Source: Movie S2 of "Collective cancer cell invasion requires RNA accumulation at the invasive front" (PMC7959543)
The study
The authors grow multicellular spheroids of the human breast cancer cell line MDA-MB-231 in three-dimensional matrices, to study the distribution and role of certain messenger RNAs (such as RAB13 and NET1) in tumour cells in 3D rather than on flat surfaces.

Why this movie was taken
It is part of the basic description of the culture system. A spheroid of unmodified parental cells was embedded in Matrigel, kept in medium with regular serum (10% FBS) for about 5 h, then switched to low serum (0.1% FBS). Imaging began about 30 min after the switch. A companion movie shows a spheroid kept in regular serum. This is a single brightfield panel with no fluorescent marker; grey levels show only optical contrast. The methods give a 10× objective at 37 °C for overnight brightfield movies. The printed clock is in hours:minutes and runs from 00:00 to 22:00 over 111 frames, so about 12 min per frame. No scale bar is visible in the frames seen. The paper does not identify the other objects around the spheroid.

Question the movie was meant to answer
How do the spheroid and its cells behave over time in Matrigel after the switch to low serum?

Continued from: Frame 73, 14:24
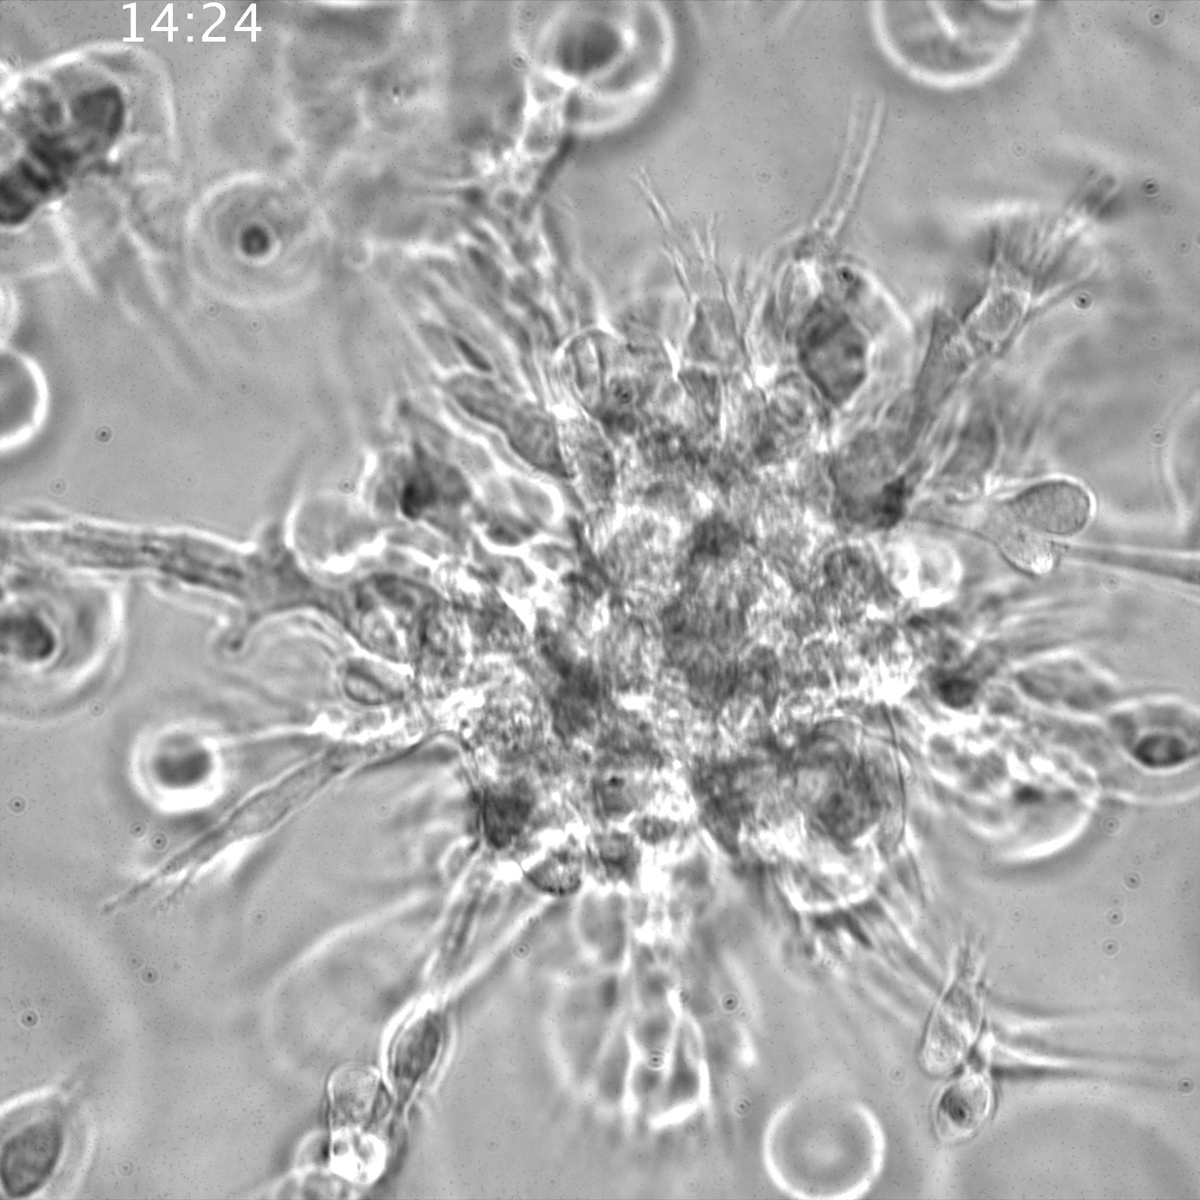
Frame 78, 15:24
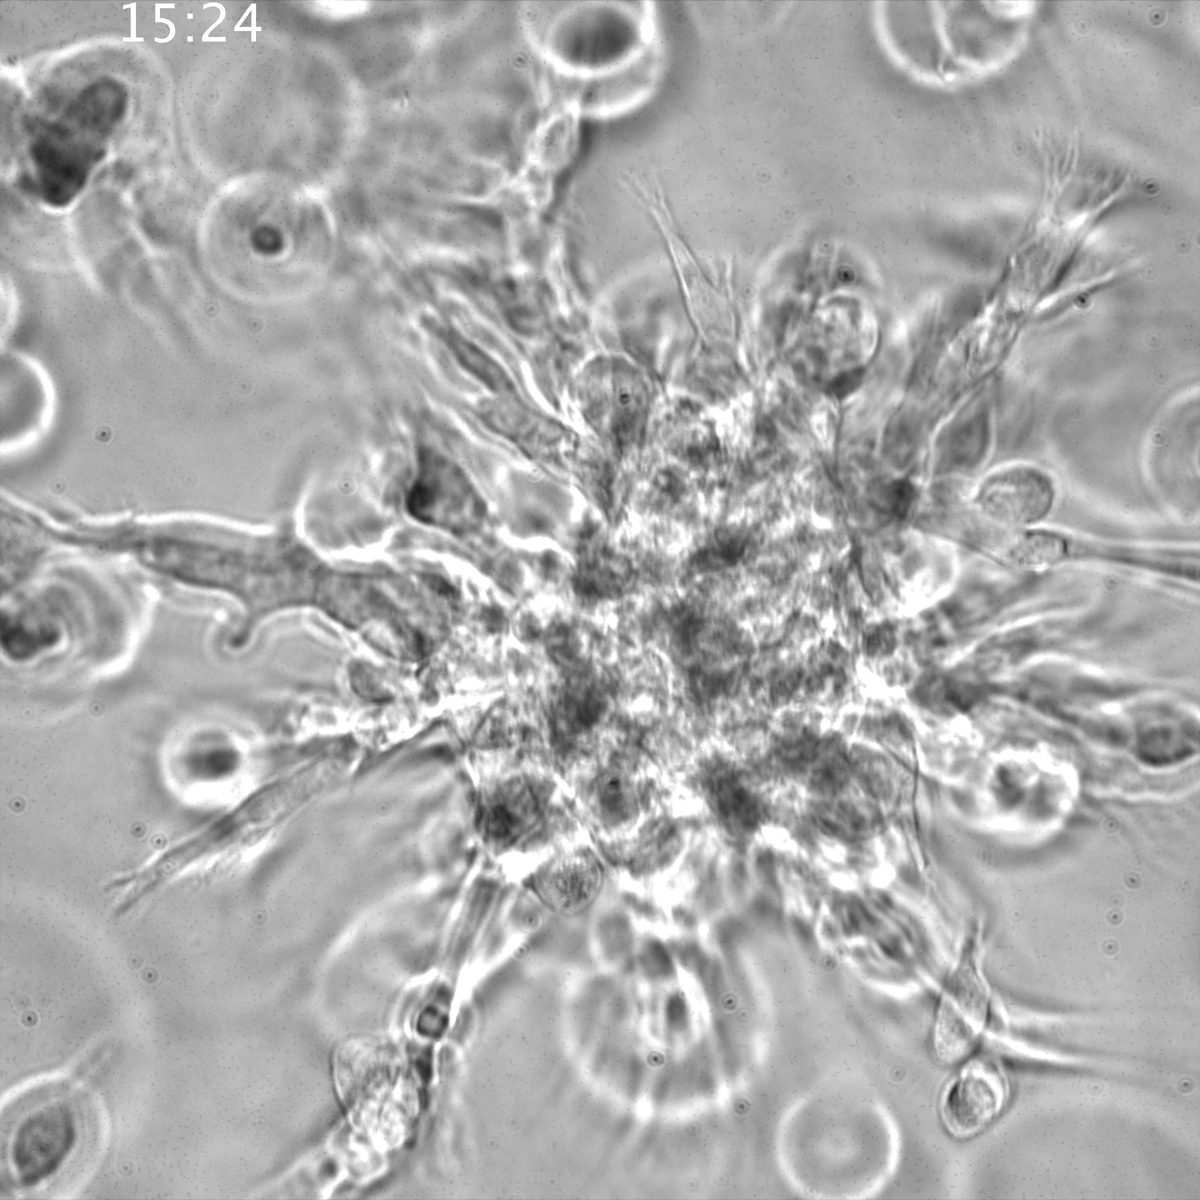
The spheroid keeps feeding cell bodies into the Matrigel and taking in neighbours, but individual fronts still fail. At the base of the strand that the branched neighbour shares with the side lobe, rounded cells merge into a broad wedge continuous with the strand, so lobe cells are probably entering it. Between the bottom fan and the opposite flank, a dark elongated body fills in among the hairs from about 14:36, opening another route outward.

Above the upper lobe, the long, parallel-sided process collapses toward its cell, mostly between 14:36 and 15:00, and the cell rounds up. Released front adhesions under continued actomyosin tension would explain this. The leader beside that lobe instead splays its brush into separate tips, supporting one cell probing with several fronts. Just below, neighbours that had linked to the spheroid by a long process continue to close the distance, their pale bodies rounding at its edge, as if reeled in.

The spindle-shaped cell near the lower edge dwindles to a small dark body, perhaps leaving focus, joining the adjacent cluster or dying. A cell beyond the mass rounds into a disc by 15:00, then becomes oval; this could be mitotic rounding or lost grip, since no daughters are visible. The neighbour drawn against the opposite flank now shows a granular body there. No cell has clearly detached.

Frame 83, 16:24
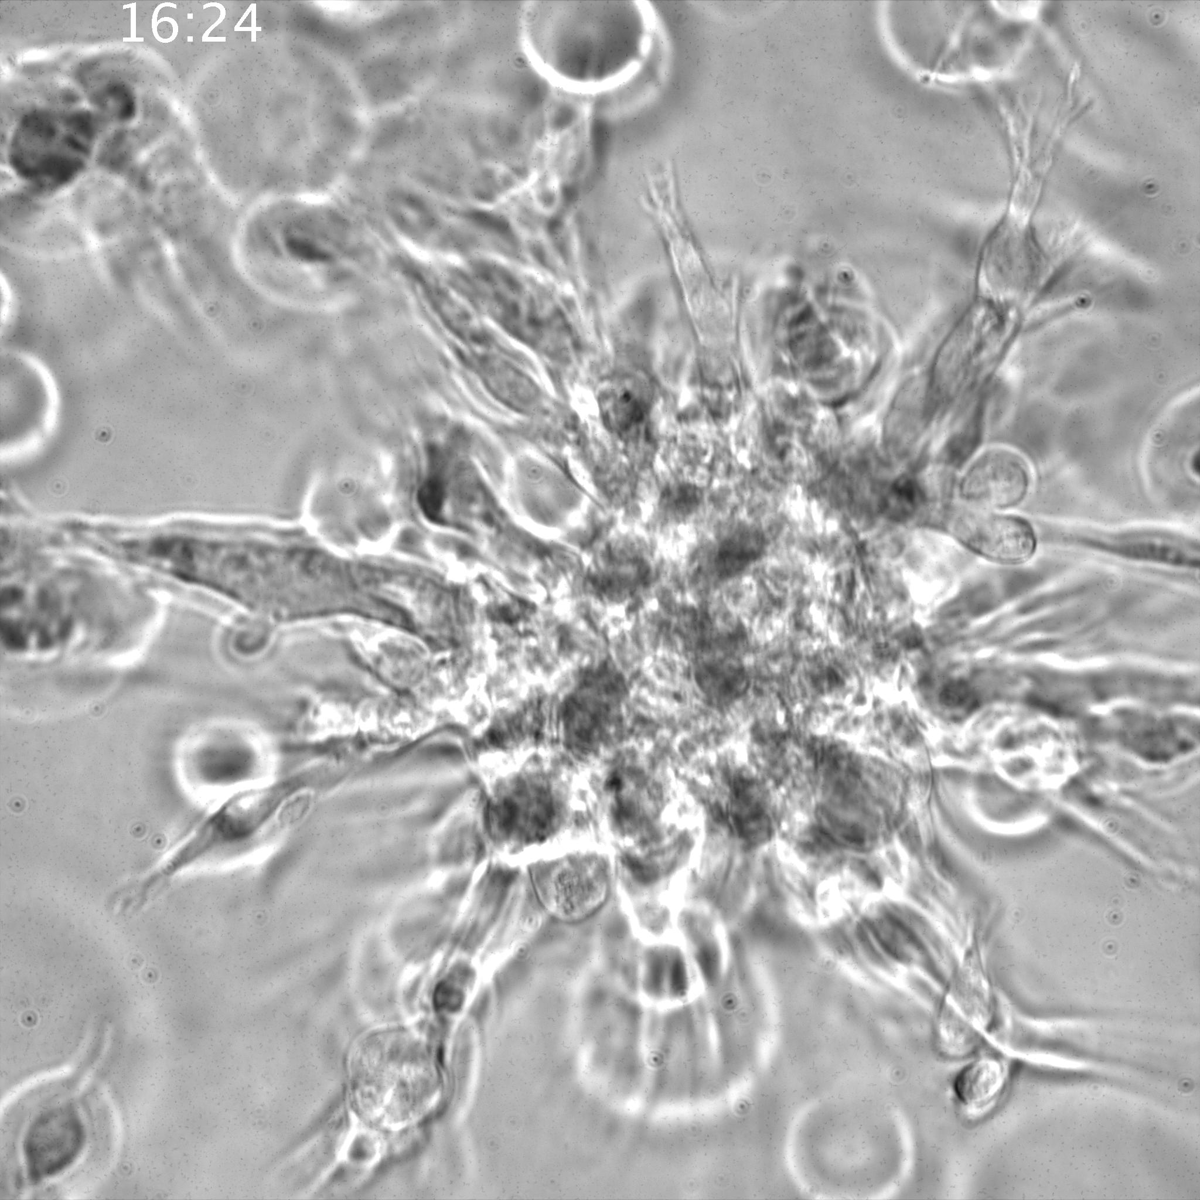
The spheroid's leading cells are now committing to particular fronts and moving their bodies up behind them. In the leader beside the upper lobe, one fork lengthens well past the others, mostly after 15:48, while a smooth body bulges into its base and the side tips thin. One front has probably won stronger integrin adhesion, so actomyosin pulls the bulk that way.

Below the side lobe's strand, the broad process becomes a compact spindle on a thin rear stalk, with no tip advance. This fits a body gathering behind an anchored front. The rounded cell above the upper lobe stays rounded, so its lost grip is not quickly recovered.

On the opposite flank, a long straight process appears beside the granular rounded cell from about 15:48. Beyond the mass, a disc-like cell turns oval and tapers toward a spheroid strand. The small dark body near the lower edge persists, shifting slightly back, which weakens the idea that it was leaving focus. No cell has clearly detached.

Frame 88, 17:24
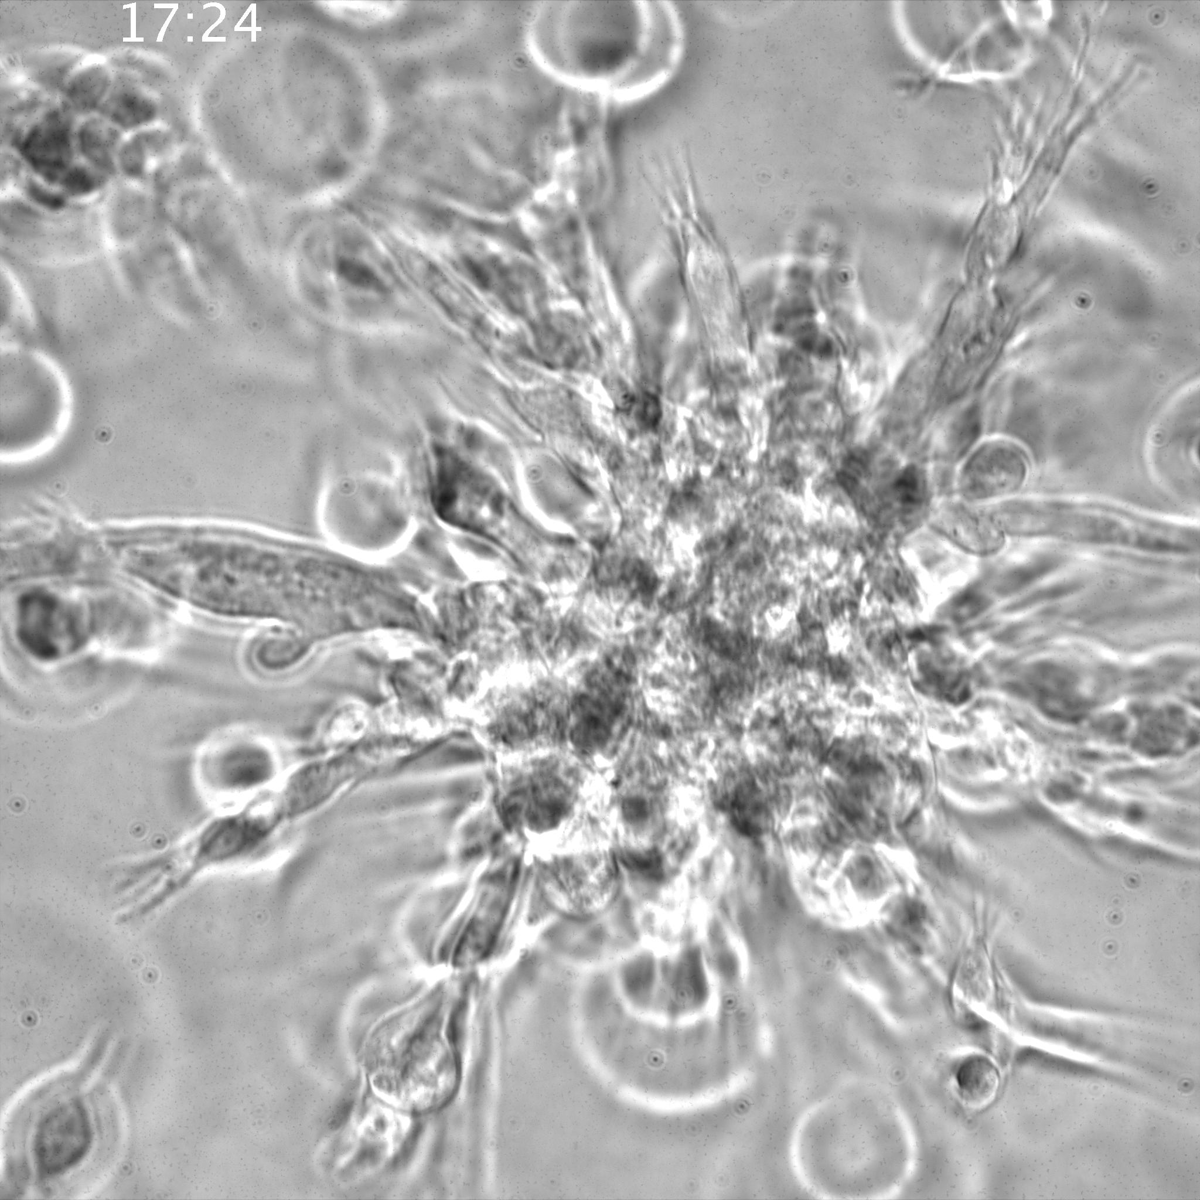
The spheroid's cells are filling paths their leaders have already secured, while fronts that had failed begin to recover. Below the side lobe's strand, the spindle's thin stalk now holds a second elongated body, so a follower, or trailing cytoplasm, is probably using the opened track; the spindle's tip splays into several spikes but scarcely advances.

In the leader beside the upper lobe, the bulging body slims and stretches as the front lengthens and branches again. This fits contents squeezing forward through a narrow gap in the Matrigel, then renewed actin-driven probing.

The rounded cell above the upper lobe elongates outward from about 16:48, so its lost grip was not lasting. On the upper side of the mass, a single neighbour that had stayed round for most of the film is now elongated toward a strand whose spikes reach it, and it moves steadily toward that strand, pulled or migrating. Near the lower edge, the small dark body slides back and gives way to a spindle in the strand, which makes death less likely.

Between the bottom fan and opposite flank, the elongated body rounds up by 16:48, and two outlines lie there by 17:12; division is possible, but so is a neighbour entering focus. No cell has clearly detached.

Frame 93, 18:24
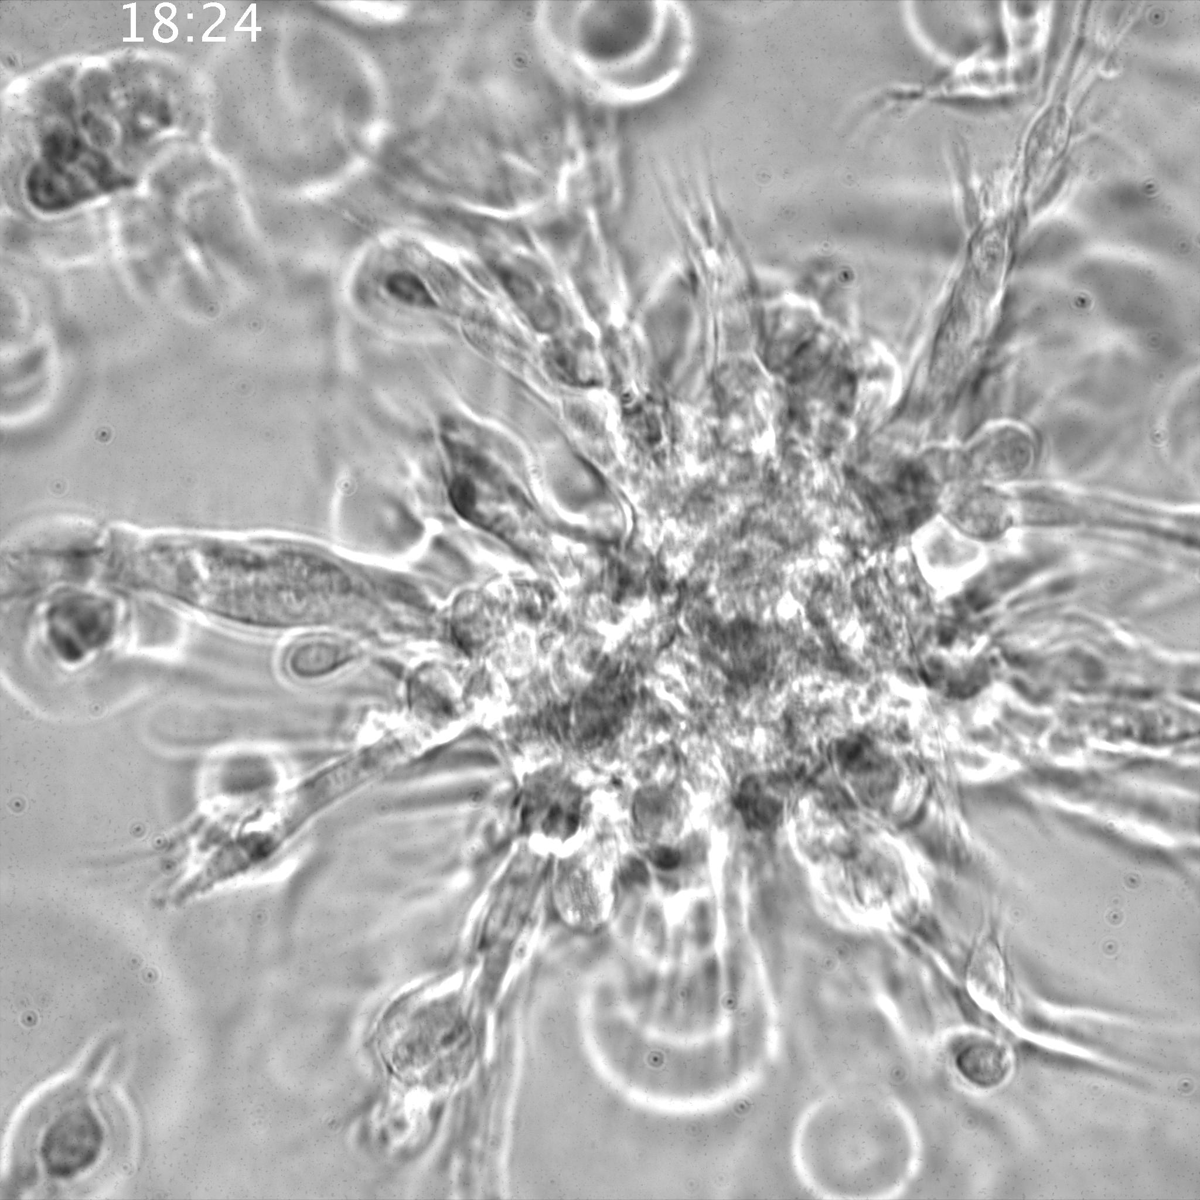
The spheroid's strands now differ: one advances while others lose ground or meet neighbours. In the leader beside the upper lobe, two swellings separated by a narrow neck move outward together, and the front runs out of view. Their steady joint travel fits a leader with a follower in one track, though one cell squeezed into two lobes by the Matrigel could look the same. Small spikes left at the neck are probably the side fronts that lost.

Below the side lobe's strand, the spindle's spiky front draws back and becomes ragged while its body stays in place, probably as integrin adhesions release under actomyosin tension. Beneath the side lobe's strand, a hooked process becomes a bulb drawn toward the mass, suggesting contents flowing back. On the upper side of the mass, the single neighbour that was approaching now lies on a strand's tip, giving it a blunt, rounded end from about 17:48. The strand has therefore gained a cell from outside rather than collapsed, although overlap in depth cannot be fully excluded.

Near the bottom fan, rounded cells become distinct and one stretches outward; division is still unproven. No cell has clearly detached.

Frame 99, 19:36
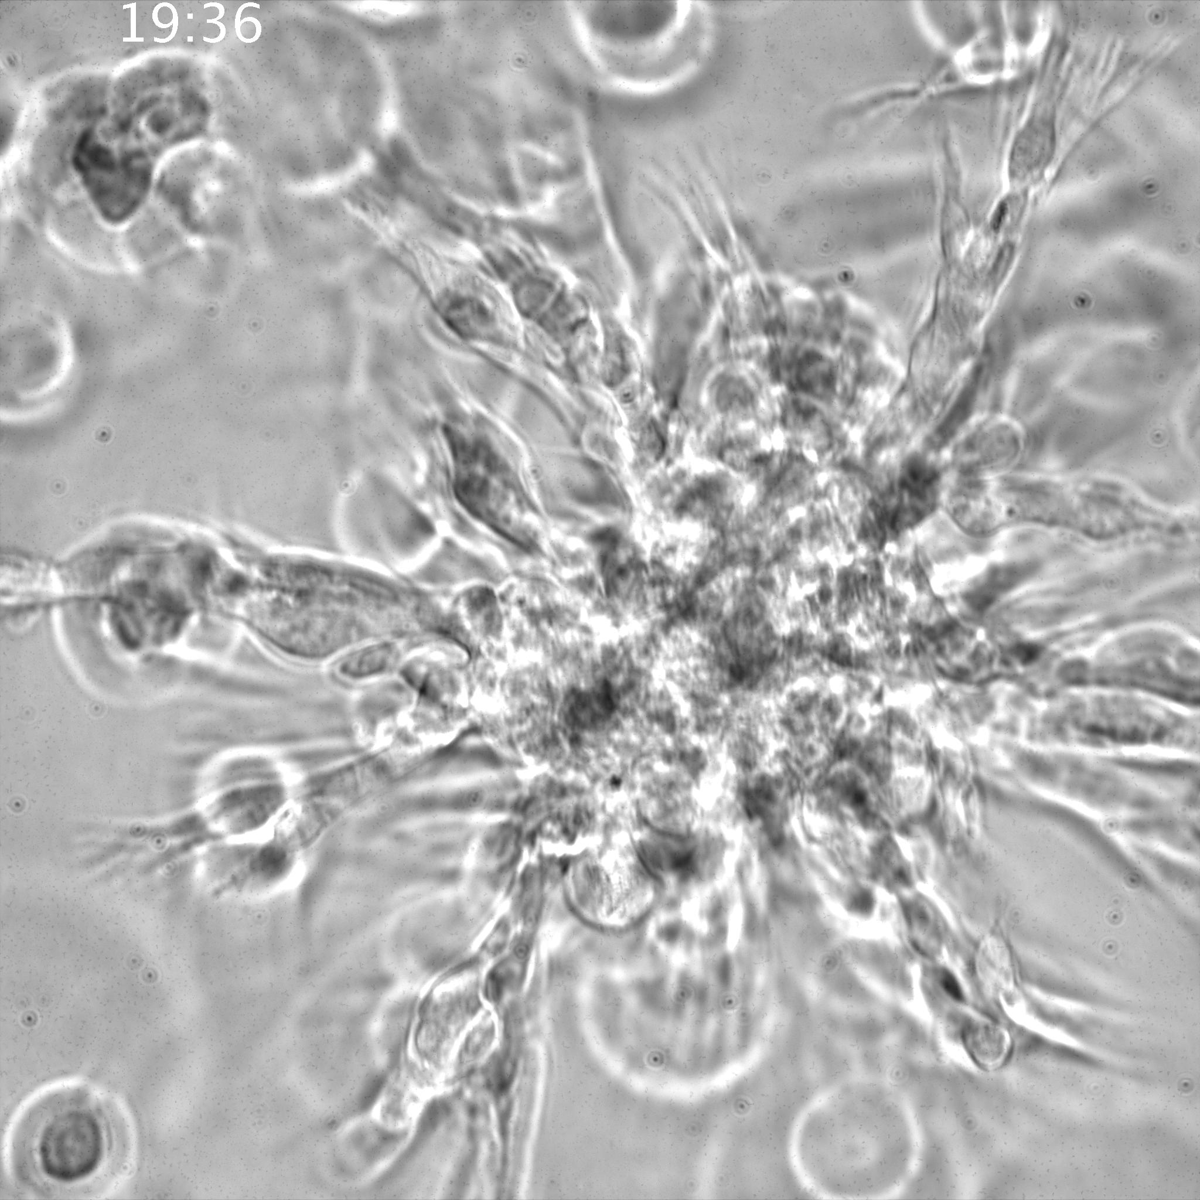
The spheroid's strands are being supplied from behind, and from neighbours ahead, while their fronts fail and are rebuilt. Between the bottom fan and the opposite flank, the bulky rounded bodies slim down from about 18:48, and a chain of elongated bodies fills the strand ahead until it meets a pear-shaped neighbour and a round one. Cells, or their contents, are probably being drawn into an opened track, so whether they divided matters less here than that they entered it.

On the upper side of the mass, the neighbour at the strand's blunt tip is drawn further in while long spikes grow past it from about 19:00. Below the side lobe's strand, the ragged spindle also extends fresh spikes as its body retreats. New actin protrusion can therefore start while contraction still pulls bodies back. A dark, rounded neighbour that has long been moving in from beyond the field comes to lie over the broad strand between about 19:00 and 19:36.

The leader beside the upper lobe has stalled: its swellings shift slightly back, and the neck between them thins, favouring two cells over one squeezed cell. The hooked bulb keeps withdrawing. A separate cell loses its processes and rounds by about 19:12, possibly through lost grip or before mitosis. No cell has clearly detached.

